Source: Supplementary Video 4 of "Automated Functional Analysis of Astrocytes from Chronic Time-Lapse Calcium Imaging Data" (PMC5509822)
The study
The authors build software (FASP) that finds astrocyte regions sharing one calcium time course, allowing for delays as a signal spreads, and test it on synthetic movies and on cultured human and rat astrocytes.

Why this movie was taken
It is the control sample, with no ATP added, of an ATP dose series (none, 1, 10 and 100 µM). Rat hippocampal astrocytes in culture carry the calcium sensor GCaMP6 (lentivirus, EF1a promoter; green pseudo-colour, brighter when calcium rises) and are imaged by confocal microscopy in HBSS. Left: the original recording. Right: the same recording with coloured outlines around regions the software detected as active; the outlines are drawn by the analysis and are not a stain. Each panel is 512 × 512 pixels. The methods give 968 ms per image and a 2 s interval; the supplement lists 100 frames and this file has 95, so exact timing is unsure. No clock or scale bar is visible.

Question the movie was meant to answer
What calcium activity, if any, occurs in these astrocytes without added ATP, and where?

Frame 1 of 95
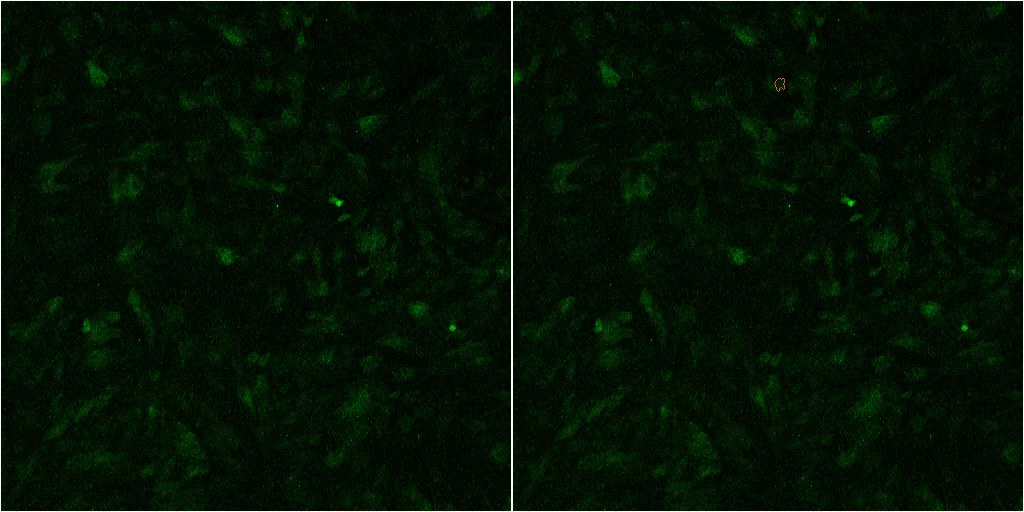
These are rat hippocampal astrocytes in culture, which signal with calcium rather than with action potentials. In astrocytes generally, ATP acts on P2Y receptors, whose Gq and phospholipase C pathway makes IP3; IP3 opens channels on the endoplasmic reticulum, and SERCA pumps then take the calcium back up. Neighbours can pass the signal on through gap junctions or released ATP. Without added ATP, this control asks how often the cells start such events themselves, from chance IP3-receptor openings, calcium entry or traces of ATP they release.

The culture starts close to rest. Most cells show only faint GCaMP6 signal, enough to trace broad, flat bodies and a few elongated ones, with no group of neighbours lit together as a wave would produce. Resting brightness also depends on how much sensor each cell received from the lentivirus, so the brighter cells are not necessarily more active. Two small, compact bright spots could be high local calcium, but also rounded or unhealthy cells or sensor aggregates; only a change over time can tell. The software outlines a single region, much smaller than most cell bodies and dim here, so if it reports a real event, that event is probably confined to part of one cell.

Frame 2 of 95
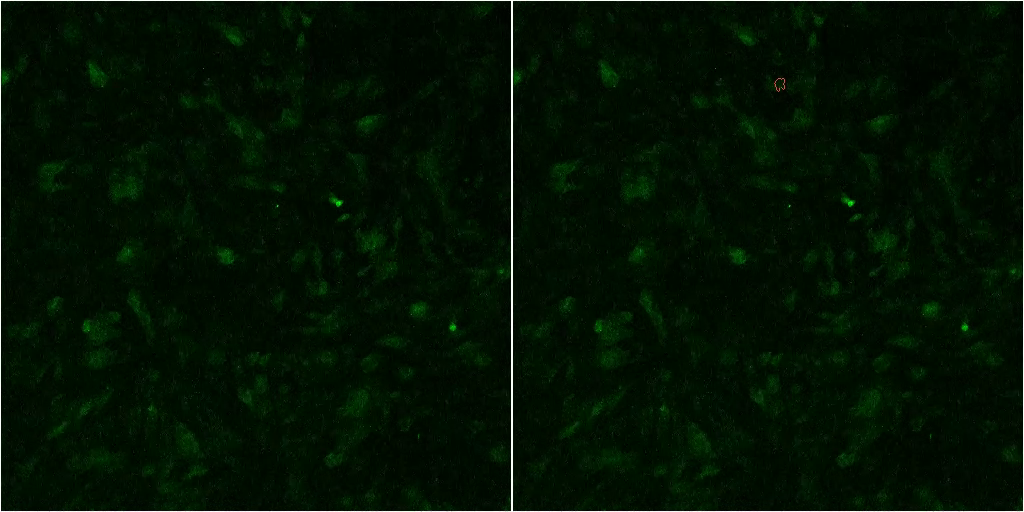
The astrocytes stay at rest over this one interval, about one to two seconds. The same cells carry the GCaMP6 signal at about the same levels, and no cell body or group of neighbours brightens clearly. The slightly smoother, darker look spans the whole field, which fits noise and video compression rather than a shared fall in calcium.

Resting calcium is probably being held low by pumps in the endoplasmic reticulum and plasma membrane, with too few IP3 receptors opening together to start a cell-wide release. The two compact bright spots also hold steady, which slightly favours a lasting cause such as rounded cells or sensor aggregates. However, IP3-driven transients in astrocytes often last several seconds or more, so one interval cannot rule out a slow event. The outlined patch remains dim, so the activity the software assigned to it is not visible yet.

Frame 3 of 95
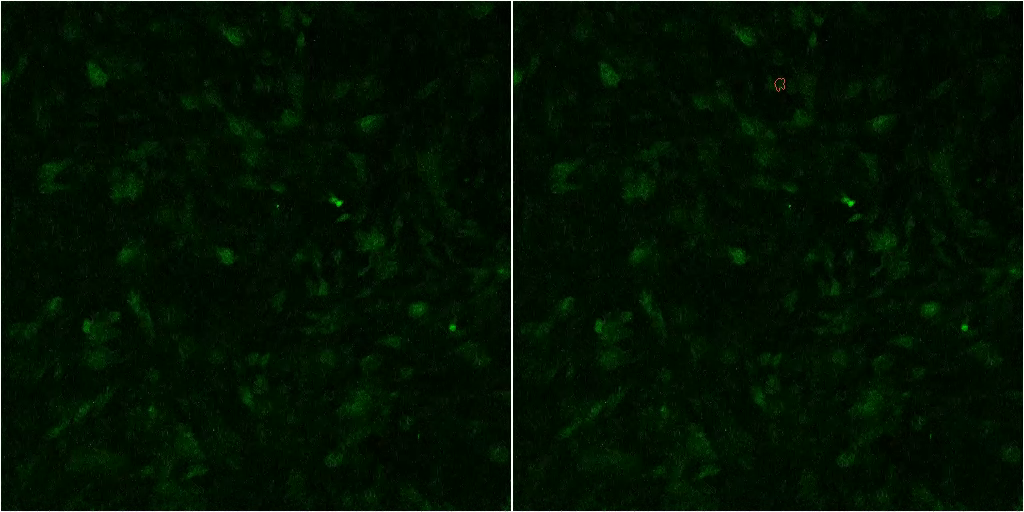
The astrocytes remain at resting calcium for a second interval. Even where the picture changes most, the same flat and elongated bodies keep their shapes and nearly their GCaMP6 levels; the small differences inside them are grainy, go both ways and do not spread, as expected from detector noise and compression at low signal rather than from calcium release.

Three frames span only about two to four seconds, so this rules out a fast, large rise in these cells but not a slow one. It does suggest that any ATP the cells release themselves is, for now, too little to drive a visible response, or is being broken down by enzymes on the cell surface; the movie cannot separate these. The compact bright spots persist, again favouring a standing source of signal over a brief transient. The outlined patch is still dim, so its event, if real, has yet to appear.

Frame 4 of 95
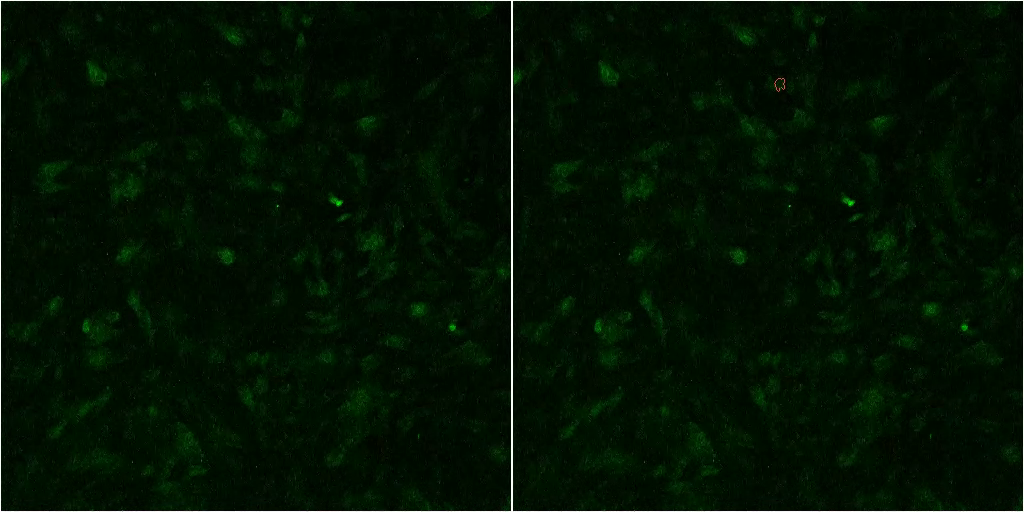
The astrocytes stay at resting calcium through a third interval, now about three to six seconds into the recording. The same flat and elongated bodies hold nearly the same GCaMP6 levels, and the faint brightening and dimming inside single cells is no larger than the earlier frame-to-frame flicker. No cell stands out from its own earlier level, and no change passes from one cell to its neighbour.

This quiet suggests that IP3 in most cells is below the level at which calcium released by one group of receptors triggers the next, so any chance openings probably die out locally. Very small or brief events of that kind could be lost at this signal level and sampling rate, so the cells are quiet only at the scale of whole cells. The outlined patch and the compact bright spots look as before.

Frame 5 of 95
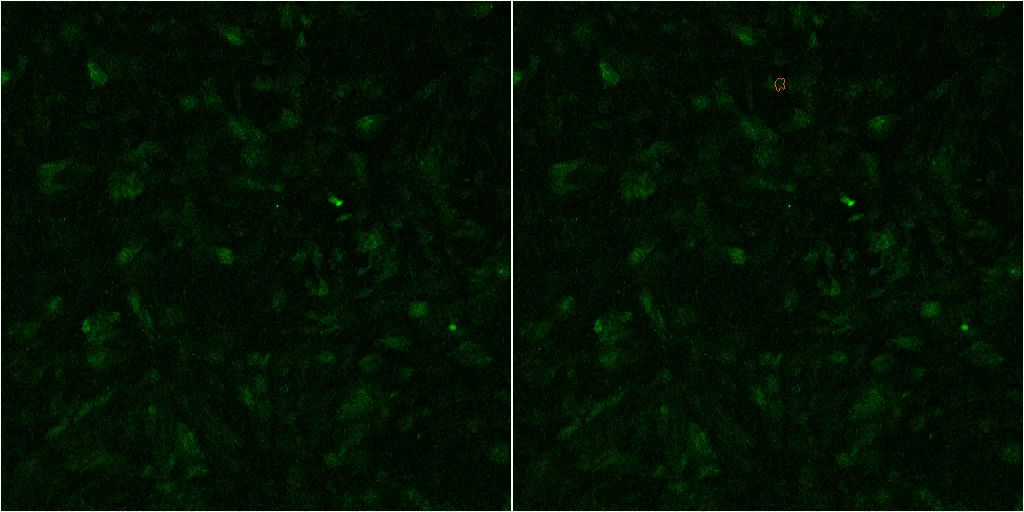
The astrocytes show no calcium event over this fourth interval, about four to eight seconds into the recording. The round and elongated bodies hold close to their earlier GCaMP6 levels; their texture looks a little crisper, but so does the dark space between cells, which points to noise and compression rather than calcium release.

The continued quiet also makes it less likely that a large release slipped between frames: astrocyte transients generally outlast this sampling interval, and GCaMP6 itself takes time to dim after calcium falls, so a whole-cell rise should have left some glow. Nor is there sign of the spreading response that cultured astrocytes can give when handling or fluid movement makes them release ATP, although any such response before recording began would be missed. The outlined patch stays dim and the compact bright spots stay steady, so the detected activity still has no visible counterpart.

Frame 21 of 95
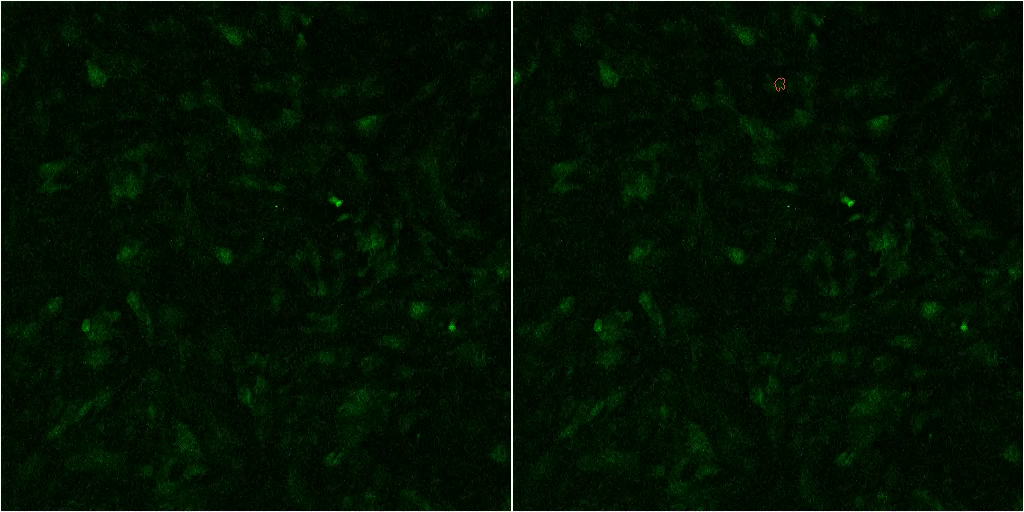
The astrocytes are still at resting calcium about 20 to 40 seconds into the recording. The same flat and elongated bodies carry similar GCaMP6 levels, and no cell or group of neighbours is clearly brighter than before. Slight differences, such as a somewhat clearer elongated cell in the lower half of the culture and fainter bodies elsewhere, are about as large as the flicker between neighbouring frames.

This longer gap tests the slow rise that the first frames could not exclude: cells gradually accumulating IP3 or calcium would now stand above their earlier level, and none clearly does. Uptake and extrusion therefore probably still balance leak and entry. A transient that rose and fully recovered between the frames examined could have been missed.

The compact bright spots have now outlasted most single IP3-driven transients, strengthening the case for rounded cells or sensor aggregates, although sustained high calcium in a damaged cell remains possible. The outlined patch is still dim.

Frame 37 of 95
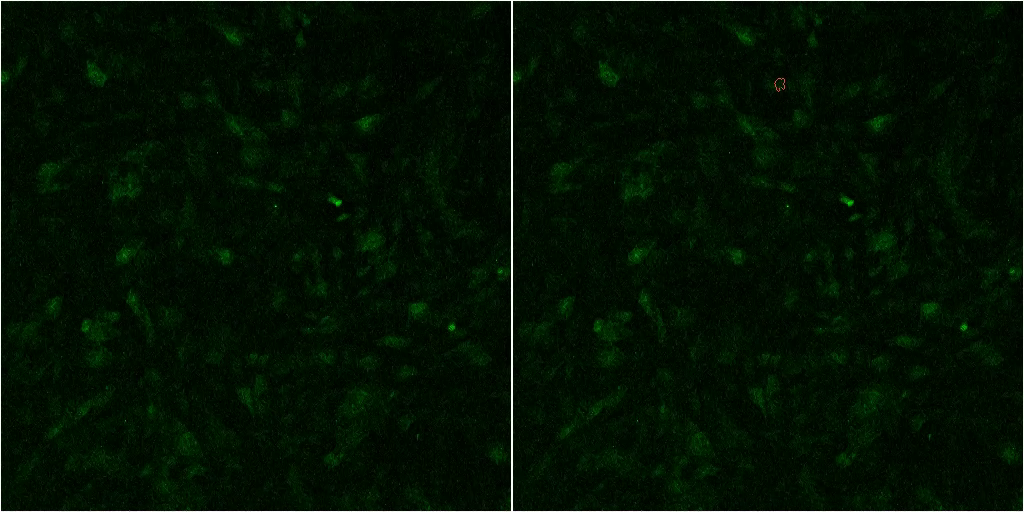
The astrocytes remain at resting calcium about 35 to 70 seconds into the recording. The same flat and elongated bodies keep nearly the same GCaMP6 levels, with no clear rise in any whole cell and no brightening passed between neighbours. Small differences in texture, including a slightly sharper spot in a cell at the edge of the field, are too close to the frame-to-frame flicker to count as calcium release.

In other astrocyte cultures, spontaneous transients often recur only once in minutes per cell, so this silence is still compatible with healthy, excitable cells. With this many cells in view, though, frequent spontaneous firing would probably have caught some of them lit, so the baseline rate is likely low. Whether the cells could respond needs the ATP-treated cultures; quiet alone cannot separate low drive from poor responsiveness.

The compact bright spots persist, and the outlined patch still shows no visible rise.

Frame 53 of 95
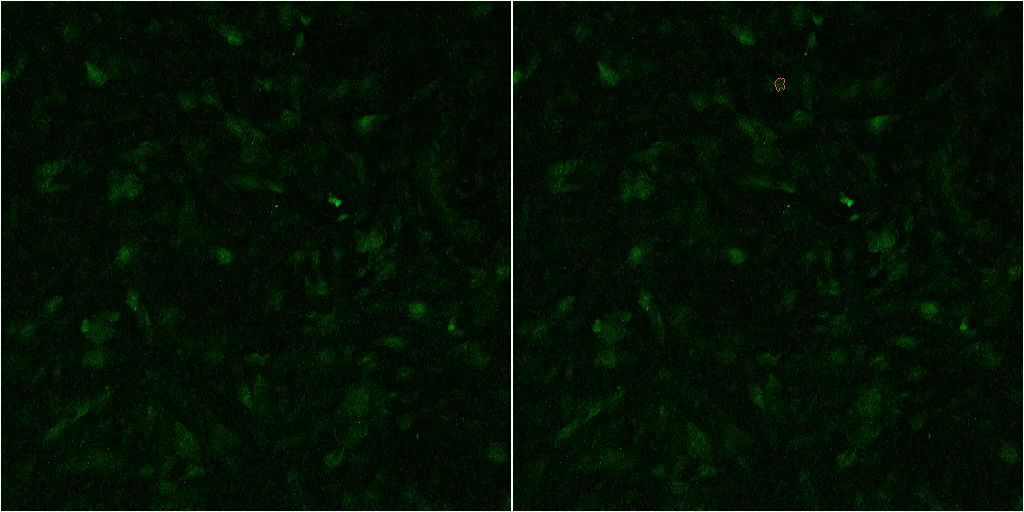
A patch of one astrocyte now leaves resting calcium, about 50 to 105 seconds into the recording, and it is the patch the software outlined. Its GCaMP6 signal starts to climb about four or five frames before this one and now stands roughly 60% above its earlier background-corrected level, the largest rise in the field. Only about half of a faint, flattened cell body lights up; the other half and the adjoining cells hardly change. A local release that recruits too few IP3 receptors to cross the cell would look like this, as would calcium entry or a separate cell overlapping the faint one.

The nearby elongated cell near the upper edge fires a briefer event. The tip of its fine process, barely visible before, flares in place within about three frames and is now fading, while a faint stalk ties it to a cell body that hardly rises. This is probably local calcium in the process rather than a drifting particle. In other work, such microdomain events at rest can come from mitochondrial release or TRPA1 entry (PMC8533159). A small cell just beyond it also sat about 30% brighter over much of this interval and is now falling back.

These cells lie close together and their active periods overlap, so a shared local trigger such as a trace of ATP is possible, but no front crosses the space between them and coincidence is not excluded. Most other cells stay at rest. Both compact bright spots have faded gradually since the start, the right-hand one by about a fifth, which could be bleaching, focus or slowly falling calcium.

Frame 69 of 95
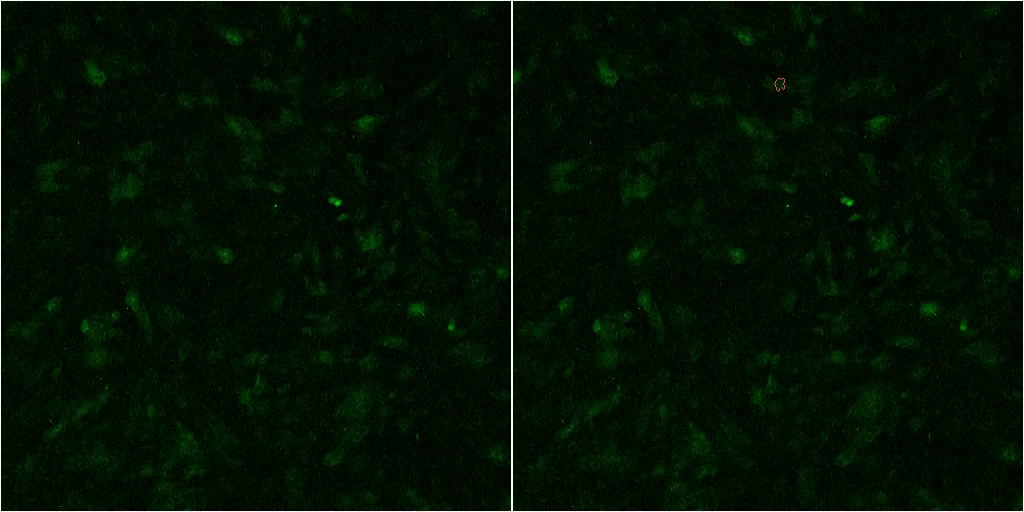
The outlined patch has completed most of a slow calcium transient by about 65 to 135 seconds. Between the previous view and this one its GCaMP6 signal reached a plateau about 90% above the background-corrected baseline, held it for some ten frames and then fell; it is now only about a third above baseline. At half height the event lasts about 17 frames, or 16 to 34 seconds. Release or entry probably kept pace with pumping through the plateau, then weakened as IP3 receptors inactivated or the store ran down, letting SERCA and plasma-membrane pumps win. The movie reports the calcium sensor only, so these steps are inferred.

The signal stays in the same half of that cell throughout, with no rise passing into its neighbours. Gap junctions and released ATP, if active here, therefore did not recruit them.

The process tip on the upper elongated cell went dark within two frames of the previous view, without moving away, so its whole event lasted only about 6 to 12 seconds. A thin process holds little volume and much membrane, which would help pumps clear it quickly. The small cell beyond it has also dropped back, to slightly below its starting level.

The rest of the culture stays near rest. The right-hand compact spot remains about a fifth dimmer than at the start, and the brighter one keeps its two touching lobes.

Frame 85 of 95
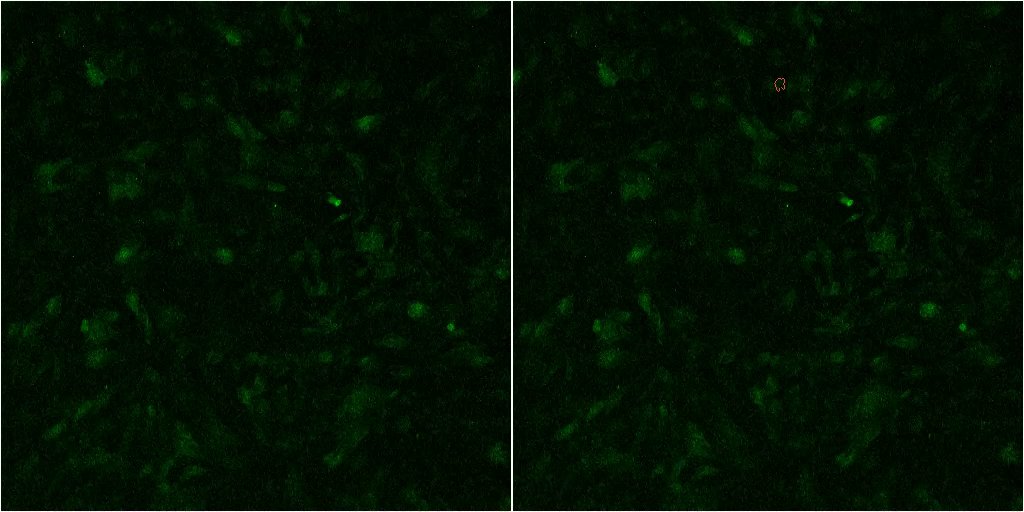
The outlined patch has recovered: its GCaMP6 signal is back at baseline about 80 to 170 seconds into the recording, with no second event. Full recovery marks the earlier rise as a reversible calcium transient rather than damage or a lasting leak. The process tip on the upper elongated cell is quiet too.

Most astrocytes keep their shapes and nearly their GCaMP6 levels, so widespread calcium overload is unlikely and severe bleaching is probably not hiding events. With no added ATP, P2Y receptors are probably driving too little IP3 production for whole-cell release in most of them.

A few cells have instead crept upward: a compact cell above the two-lobed bright spot is now nearly a fifth brighter than at the start, and one in the left half of the culture about a tenth. They have no sharp onset or decay and look slightly more compact, so slow rounding, thickening or a change in focus explains them as well as slowly rising resting calcium does.

The two-lobed spot persists, and its weaker lobe has faded a little further. Falling calcium in a rounded cell, focus and bleaching all remain possible.

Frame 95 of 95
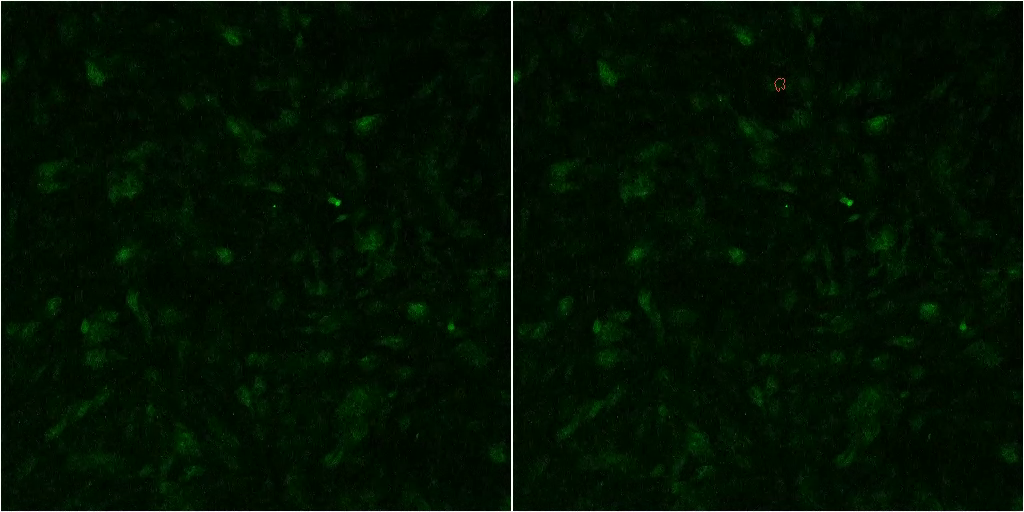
The astrocytes end the recording near resting calcium, about 90 to 190 seconds in. The flat and elongated bodies mostly carry nearly their starting GCaMP6 levels, and no cell is in the middle of a rise and decay or passing one to a neighbour. The outlined patch stays at its pre-event baseline.

For this control, the visible answer is sparse, local activity without added ATP. One part of one cell made a slow transient that fully reversed, and nearby a process tip flared briefly and a small cell brightened modestly; none recruited its neighbours visibly. The cells can therefore start calcium events themselves, but pumping and weak coupling probably keep them small, and any self-released ATP stays too weak to set off a wave.

Both compact spots remain, each dimmer than at the start by roughly 15 to 25%. The decline has been gradual rather than a flicker, so bleaching, a slow focus change or slowly falling calcium are all possible. Two other cells end about a fifth brighter, again without a transient, so resting signal has drifted in both directions. A pinpoint below the thin elongated cell near the two-lobed spot keeps its place and brightness, which favours an aggregate or debris over a transient.

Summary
In astrocytes generally, ATP acts on P2Y receptors to make IP3, which releases calcium from the endoplasmic reticulum (PMC5601250); pumps then clear it, and neighbours can pass the signal on. Without added ATP, most of these cultured cells stayed near resting calcium, and no wave crossed the culture. Through frame 37 (about 35 to 70 s) no cell clearly fired. Then a small group of nearby cells in the upper part of the culture became active. A small cell rose about 30% over frames 39 to 53. The tip of a fine process on the adjacent elongated cell flared at frames 49 to 54, for about 6 to 12 s. In a faint flat cell close by, half the body rose from about frame 48, held about 90% above baseline over frames 54 to 64 and recovered over roughly the next ten to fifteen frames; at half height it lasted 16 to 34 s. By frame 85 the culture was near rest again. Pumping probably balanced leak and entry elsewhere, while self-released ATP probably stayed too weak to recruit neighbours. Retained shape, and a typical loss of only about 5% in cell signal, argue against widespread calcium overload or severe bleaching.

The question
Without added ATP, calcium activity is rare and local. The single region the software marks is a real transient: it lights inside the outline, survives correction for drift, and stays in about half of one cell. The brief process-tip event close by is equally clear but not outlined. The small cell's rise is weaker evidence. The movie answers the question well for events of this size over one to three minutes; smaller or faster ones could be lost in the noise. By the same criterion, the control has 2 active sites, and the movies with 1, 10 and 100 µM ATP have about 10, 176 and 386, so sister cultures can respond strongly. These are different fields, so they do not prove that these particular cells could.

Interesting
The three active sites lie close together and overlap in time, the two clearest starting within about two frames of each other. A shared trigger, such as a trace of ATP or a mechanical disturbance, could explain this, but no front links them and coincidence is possible (low confidence). Longer recordings with apyrase, a P2Y blocker or a gap-junction blocker would test it.

The process tip cleared several times faster than the patch in the cell body. A high surface-to-volume ratio may explain it, or a different source: in other work, microdomain events at rest involve mitochondrial release or TRPA1 entry (PMC8533159). Removing external calcium, or blocking TRPA1 or IP3 receptors, would separate these.

Resting signal drifts in both directions. The two compact bright spots fade by roughly 15 to 25%, while two ordinary cells gain about a fifth. Bleaching alone cannot explain both; focus, cell thickness and resting calcium could. A ratiometric sensor and focal stacks would help. The whole field also slides steadily left by about 1.5 pixels, which is drift of the dish rather than migration.

